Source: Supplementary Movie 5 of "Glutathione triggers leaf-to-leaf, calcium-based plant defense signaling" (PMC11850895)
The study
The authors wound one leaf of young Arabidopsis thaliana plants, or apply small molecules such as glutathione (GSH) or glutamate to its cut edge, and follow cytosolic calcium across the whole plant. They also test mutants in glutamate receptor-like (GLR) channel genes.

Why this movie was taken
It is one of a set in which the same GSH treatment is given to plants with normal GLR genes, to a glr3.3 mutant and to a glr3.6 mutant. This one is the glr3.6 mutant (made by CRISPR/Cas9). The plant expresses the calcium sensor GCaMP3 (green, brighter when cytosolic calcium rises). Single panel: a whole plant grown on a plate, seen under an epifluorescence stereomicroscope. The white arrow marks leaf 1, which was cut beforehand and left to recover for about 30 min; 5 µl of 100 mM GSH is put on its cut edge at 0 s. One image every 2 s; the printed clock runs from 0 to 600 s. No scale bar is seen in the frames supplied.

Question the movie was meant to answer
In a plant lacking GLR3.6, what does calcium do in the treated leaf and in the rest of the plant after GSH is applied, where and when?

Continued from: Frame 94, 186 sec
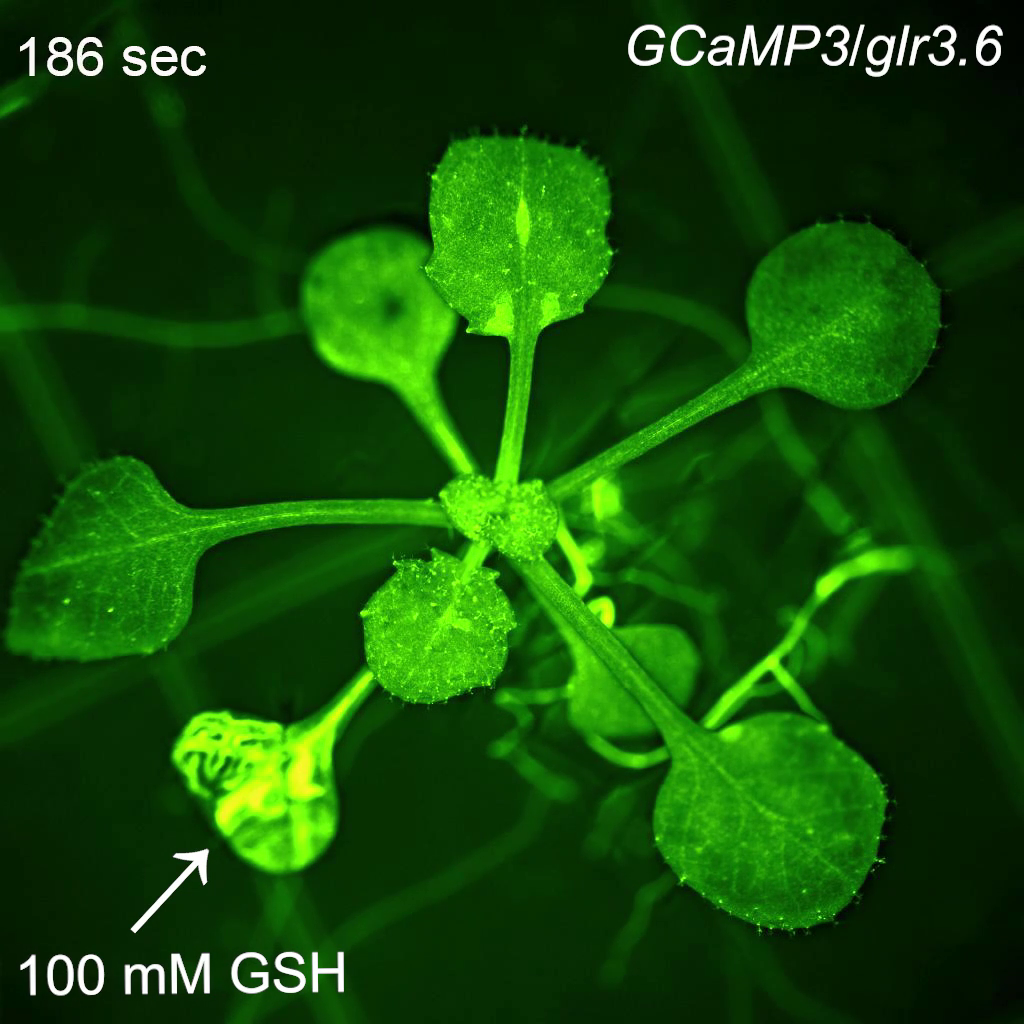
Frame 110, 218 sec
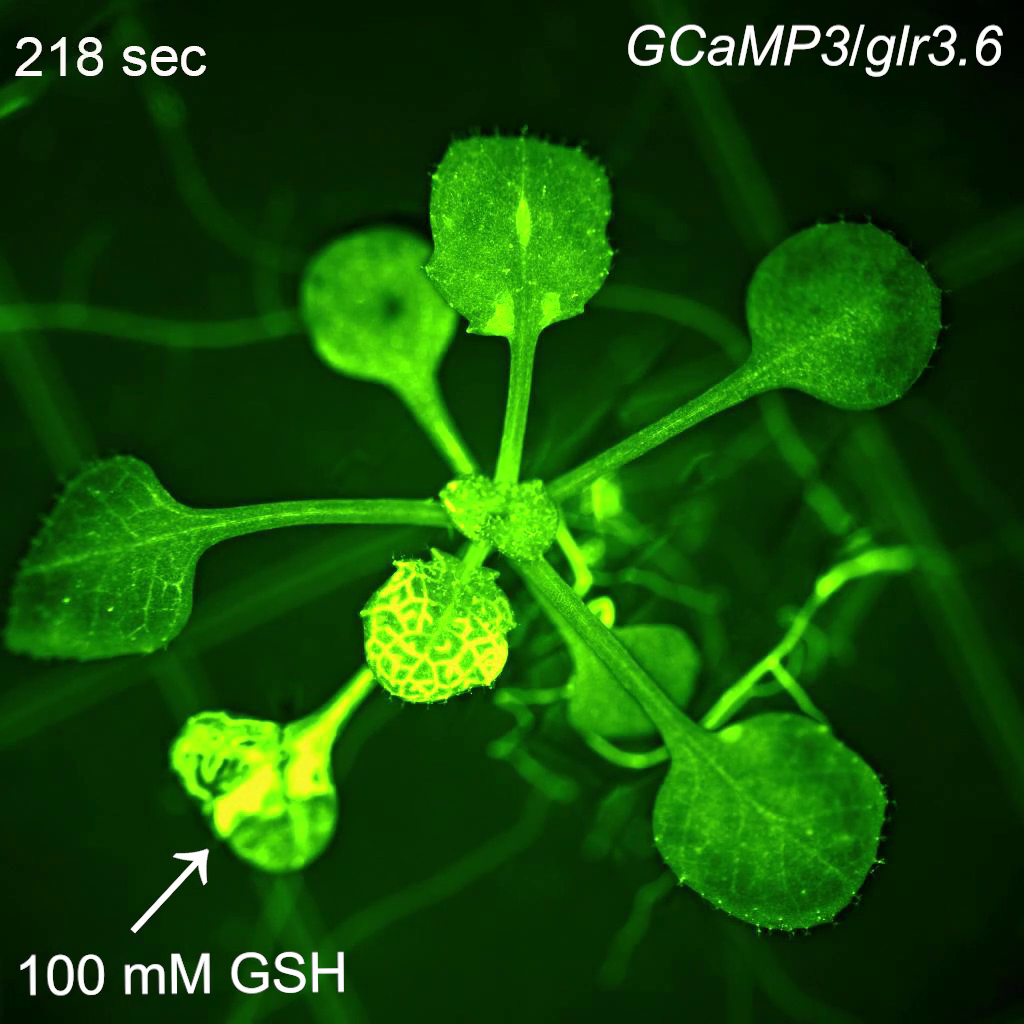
The calcium signal now reaches another leaf, so losing GLR3.6 does not abolish systemic spread; the block near the crown I considered earlier looks unlikely for this route. In the young leaf overlying leaf 1's petiole, GCaMP3 faintly outlines minor veins on both sides of the blade by 196 s, about 155 s after contact, then intensifies into a nearly continuous network by 218 s. The areoles between veins stay darker, and the midrib and leaf base change less.

This vein-patterned rise fits a vascular signal opening calcium channels, perhaps GLR3.3, in vein-associated cells, although direct influence from the touching petiole is not excluded. The blade responds without a visible front in its own petiole, so the signal may travel deep in the bundle or with little calcium change there.

Small crown spots also brighten, and a few minor veins near the base of the adjacent older leaf may be starting to respond. The remaining leaves stay at rest, so spread is selective so far.

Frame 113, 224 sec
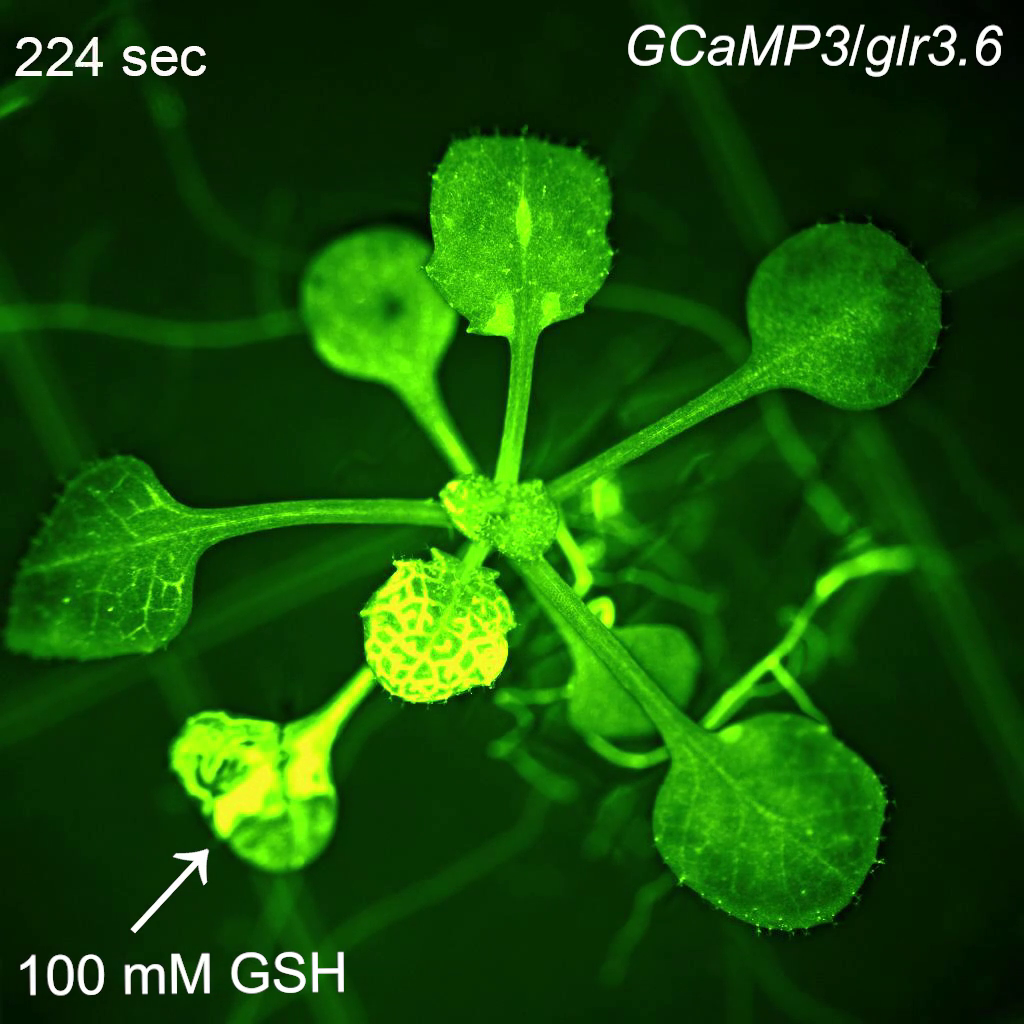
The calcium signal is now clearly established in a second connected leaf, confirming the tentative response noted in the older leaf adjacent to the young one. Its minor veins near the blade base brighten steadily, most strongly on the side facing leaf 1 and more faintly on the other. This leaf does not visibly touch leaf 1, so contact cannot easily explain its response, which strengthens the case for a vascular route through the crown. The one-sided bias probably reflects which vascular strands connect to leaf 1. Its petiole shows no clear advancing front, again suggesting transport deep in the bundle or with little calcium change on the way.

In the young leaf, the vein network thickens and extends into teeth near the base, while areoles begin to narrow as calcium probably rises in cells flanking the veins. Small streaks in a crown leaf also intensify. The remaining leaves stay at rest, so spread without GLR3.6 is still selective.

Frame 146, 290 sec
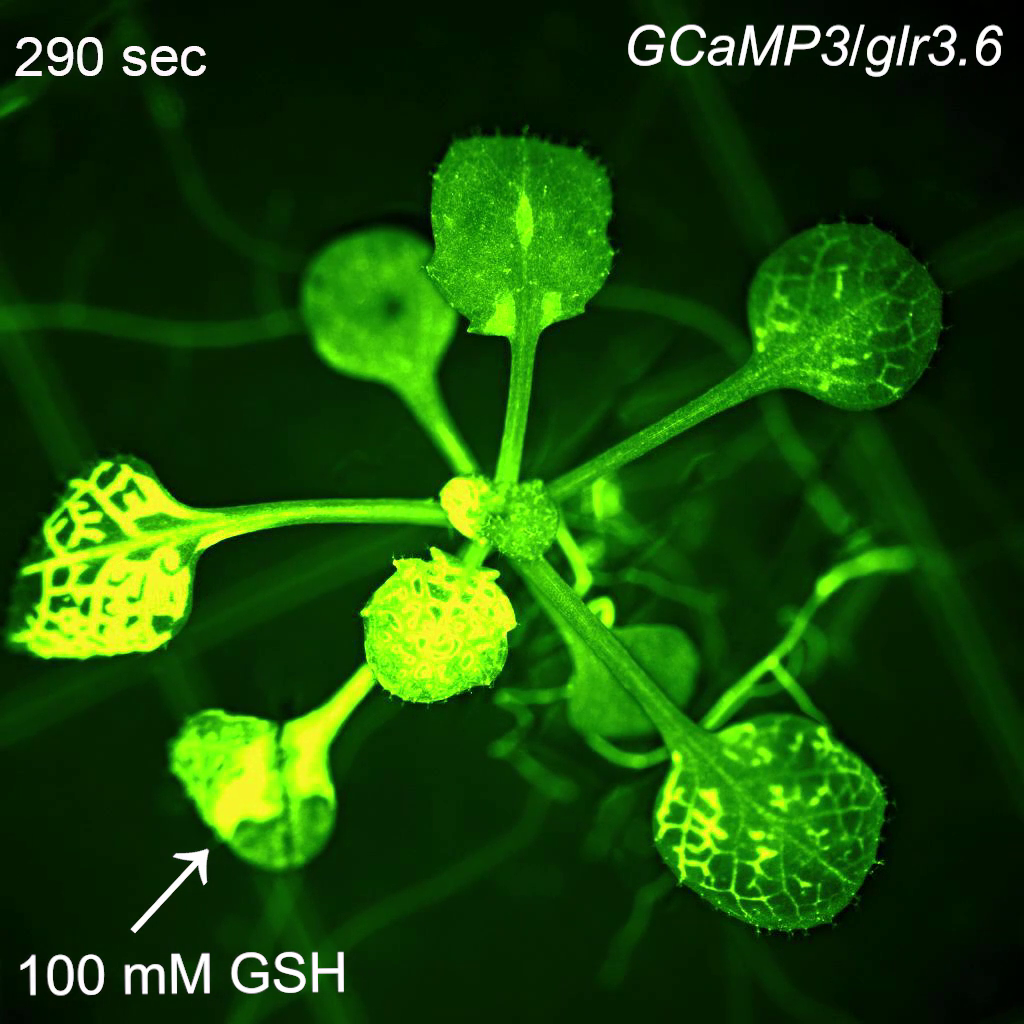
The calcium signal spreads through more of the rosette without GLR3.6, recruiting two more leaves. The large leaf to the other side of leaf 1 lights up in minor veins from about 246-256 s, first and most strongly in the half facing leaf 1. The leaf farther round the crown follows by about 268 s, nearly four minutes after contact. This staggered order fits a slow vascular signal sorted by how directly each leaf connects to leaf 1.

In the older leaf beside the young one, GCaMP3 advances from the base toward the tip, then veins broaden into the areoles. Its midrib and petiole brighten after the minor veins, supporting arrival with little early petiole calcium. In the young leaf the areoles fill, probably as mesophyll cells respond to glutamate or a cell-to-cell relay.

The youngest large leaf and the two smooth, round probable cotyledons show no clear response, so spread is broader but still selective. Leaf 1 has split: its petiole and the blade nearer the midrib base stay very bright, which suggests continued supply, while the wetted tip that responded first is now much dimmer. The tip cells may have recovered or desensitized, or the concentrated, probably acidic drop may have harmed them or dimmed the sensor.

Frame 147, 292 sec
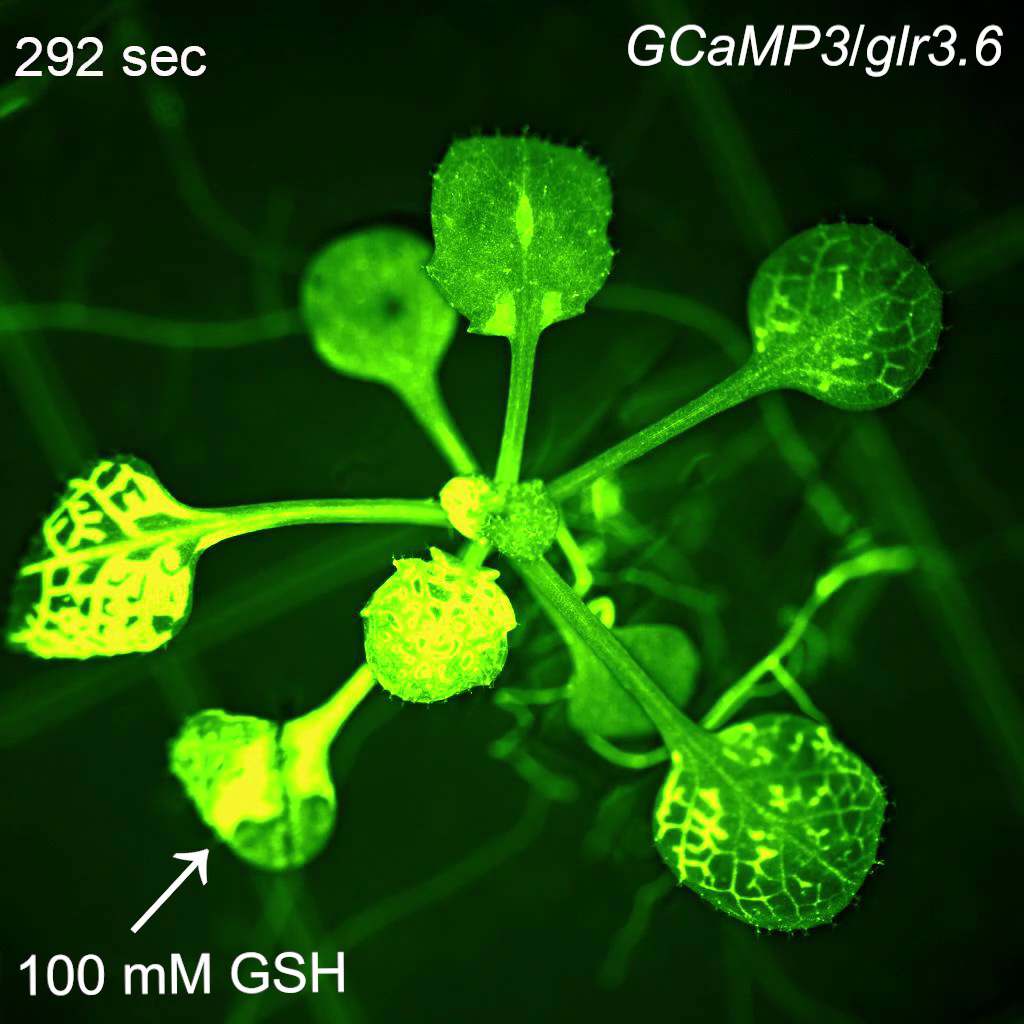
The rosette's calcium pattern barely changes in these two seconds, so cell recruitment is slow compared with the frame interval. The two most recently recruited leaves keep their vein networks without a clear advance, and the youngest large leaf and probable cotyledons stay at rest.

In the young leaf, GCaMP3 is brightest in closed loops, many around darker cores, while tissue outside the loops is elevated but less bright. These loops are probably calcium fronts closing in on the areoles from surrounding veins, with cells behind them past their peak as pumps remove calcium. The loops look slightly tighter, but this is close to flicker. If this reading holds, mesophyll cells relay a transient rise instead of simply filling and staying high, and that local relay works without GLR3.6. Uneven sensor levels or display sharpening could also contribute to the loops.

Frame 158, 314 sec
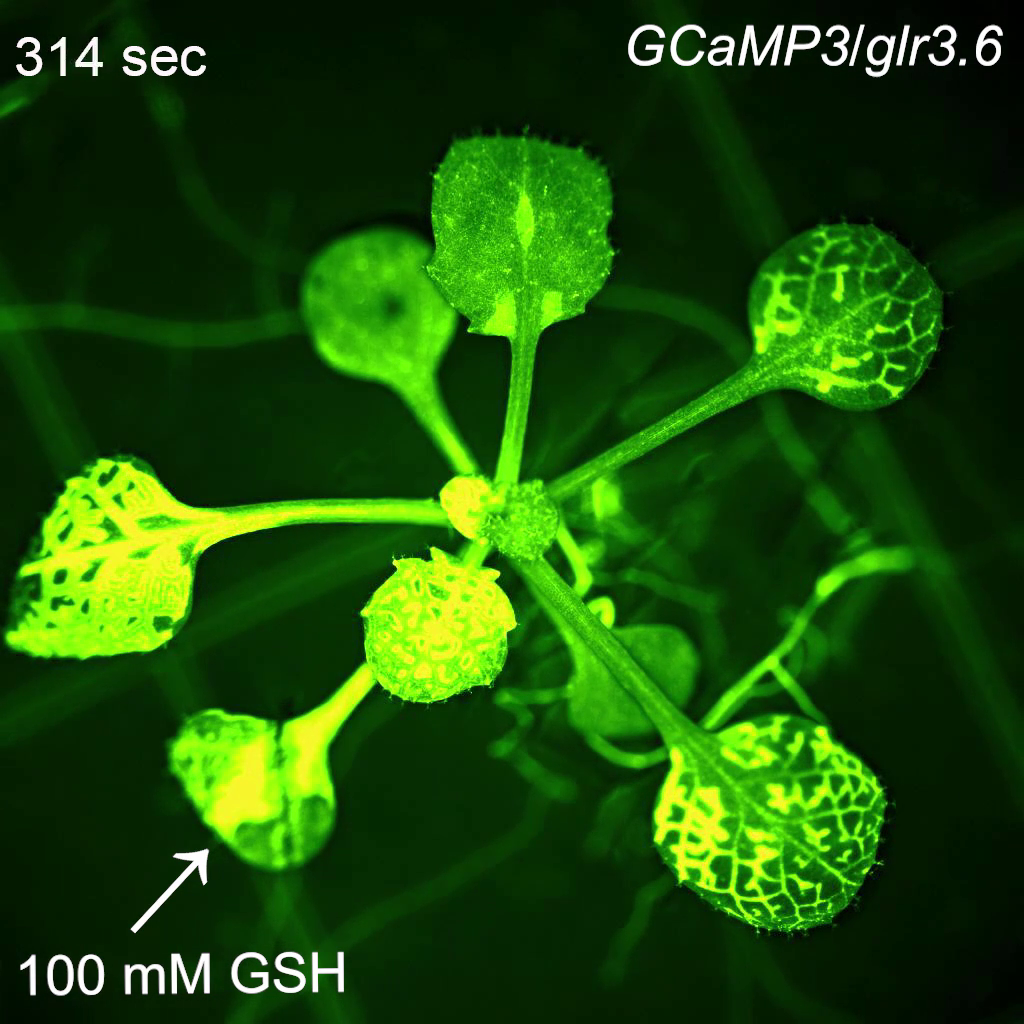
The responding leaves now run the same calcium programme at staggered stages: minor veins first, then the tissue between them, all without GLR3.6. In the large leaf on the far side of leaf 1, GCaMP3 thickens gradually around veins that were already active, and the half facing away from leaf 1 catches up. The leaf farther round the crown follows more weakly. Midribs and petioles of both remain comparatively dim, so the signal probably travels deep in the bundle and becomes visible where fine veins release an agonist or depolarize neighbouring cells.

In the older leaf, dark areoles shrink over about 20 s and nested loops appear in the half facing leaf 1. Loops in the young leaf also tighten or close into small patches. This supports fronts moving inward through mesophyll with recovery behind them, although saturation and sharpening still limit that reading. A cell-to-cell relay or diffusing glutamate could drive them.

The youngest large leaf shows no more than faint specks standing out slightly from their surroundings, too weak to call recruitment, and the probable cotyledons show no clear response. Leaf 1's petiole and midblade stay high, so spread is mainly deepening within recruited leaves.

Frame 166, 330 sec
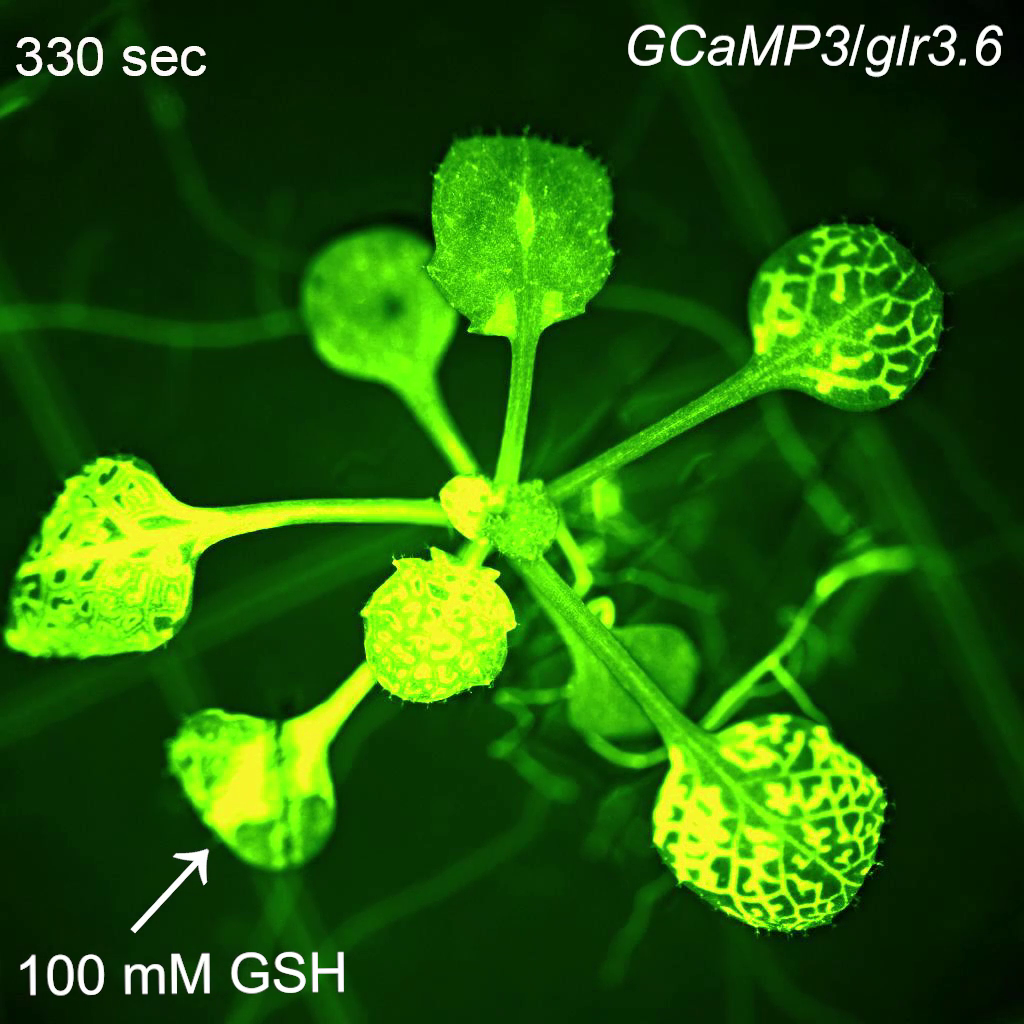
The mesophyll wave progresses without GLR3.6, and the older leaf now shows recovery behind it more clearly. In the half facing leaf 1, GCaMP3 dims behind narrowing loops, and similar loops spread through the opposite half. Uniform filling would not produce this order, so each areole is probably crossed inward by a relayed calcium rise while pumps lower calcium in the cells activated first. The young leaf's loops are breaking into short arcs and patches, as expected if fronts meet, though saturation limits that reading.

The large leaf on the far side of leaf 1 is still in its rising phase: bright areas around minor veins broaden and merge, while its midrib rises only gradually and its petiole stays dim. The jump in brightness at 330 s affects the whole image and is not a calcium rise. The leaf farther round thickens more slowly.

In the youngest large leaf, a few specks near the side margins are slowly gaining on their surroundings and may be the first fine-vein cells to respond; its petiole is unchanged. The probable cotyledons show no clear response.

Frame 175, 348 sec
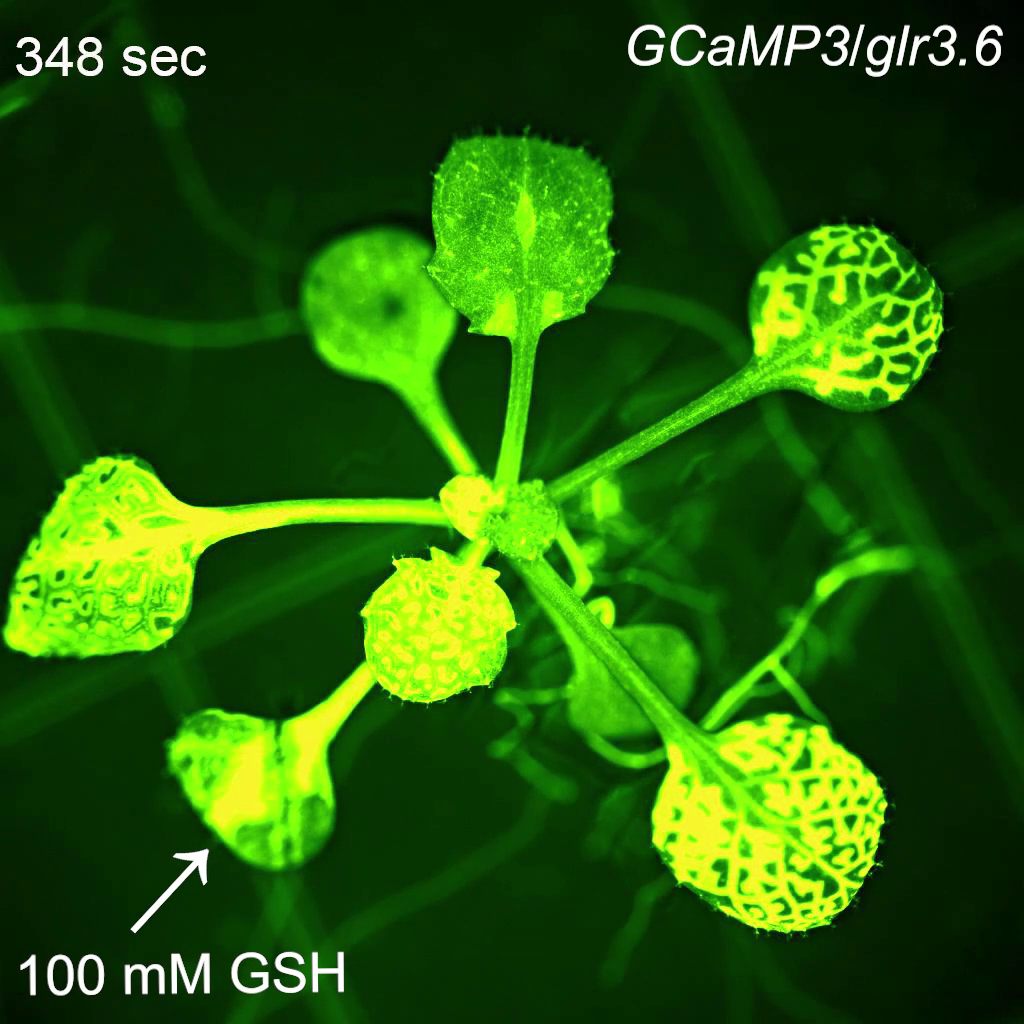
The mesophyll phase now dominates the large leaf on the far side of leaf 1, where tissue between the veins is recruited without GLR3.6. GCaMP3 broadens steadily from the minor veins: in the half facing leaf 1 neighbouring bright zones merge and few dark areoles remain, while the other half follows with thicker veins and shrinking gaps. Filling an areole takes roughly a minute or more, slower than direct electrical spread would predict, so diffusing glutamate or a calcium relay between mesophyll cells is more likely. No loops or recovery are visible there yet, though saturation could hide early decline. The outer midrib keeps rising slowly, but the midrib base and petiole remain dimmer than the flanking tissue.

The leaf farther round the crown thickens its network more slowly. The older leaf keeps dimming behind its loops, especially in the half facing leaf 1, as its cells restore low calcium.

The youngest large leaf now begins to respond, about five minutes after contact. Scattered short streaks and spots, several near the side margins, gradually gain on the tissue around them while the petiole stays unchanged. Like the other leaves, it therefore probably starts in fine veins, but in isolated groups of cells rather than a network, as expected if little agonist reaches it. The probable cotyledons show no clear response.

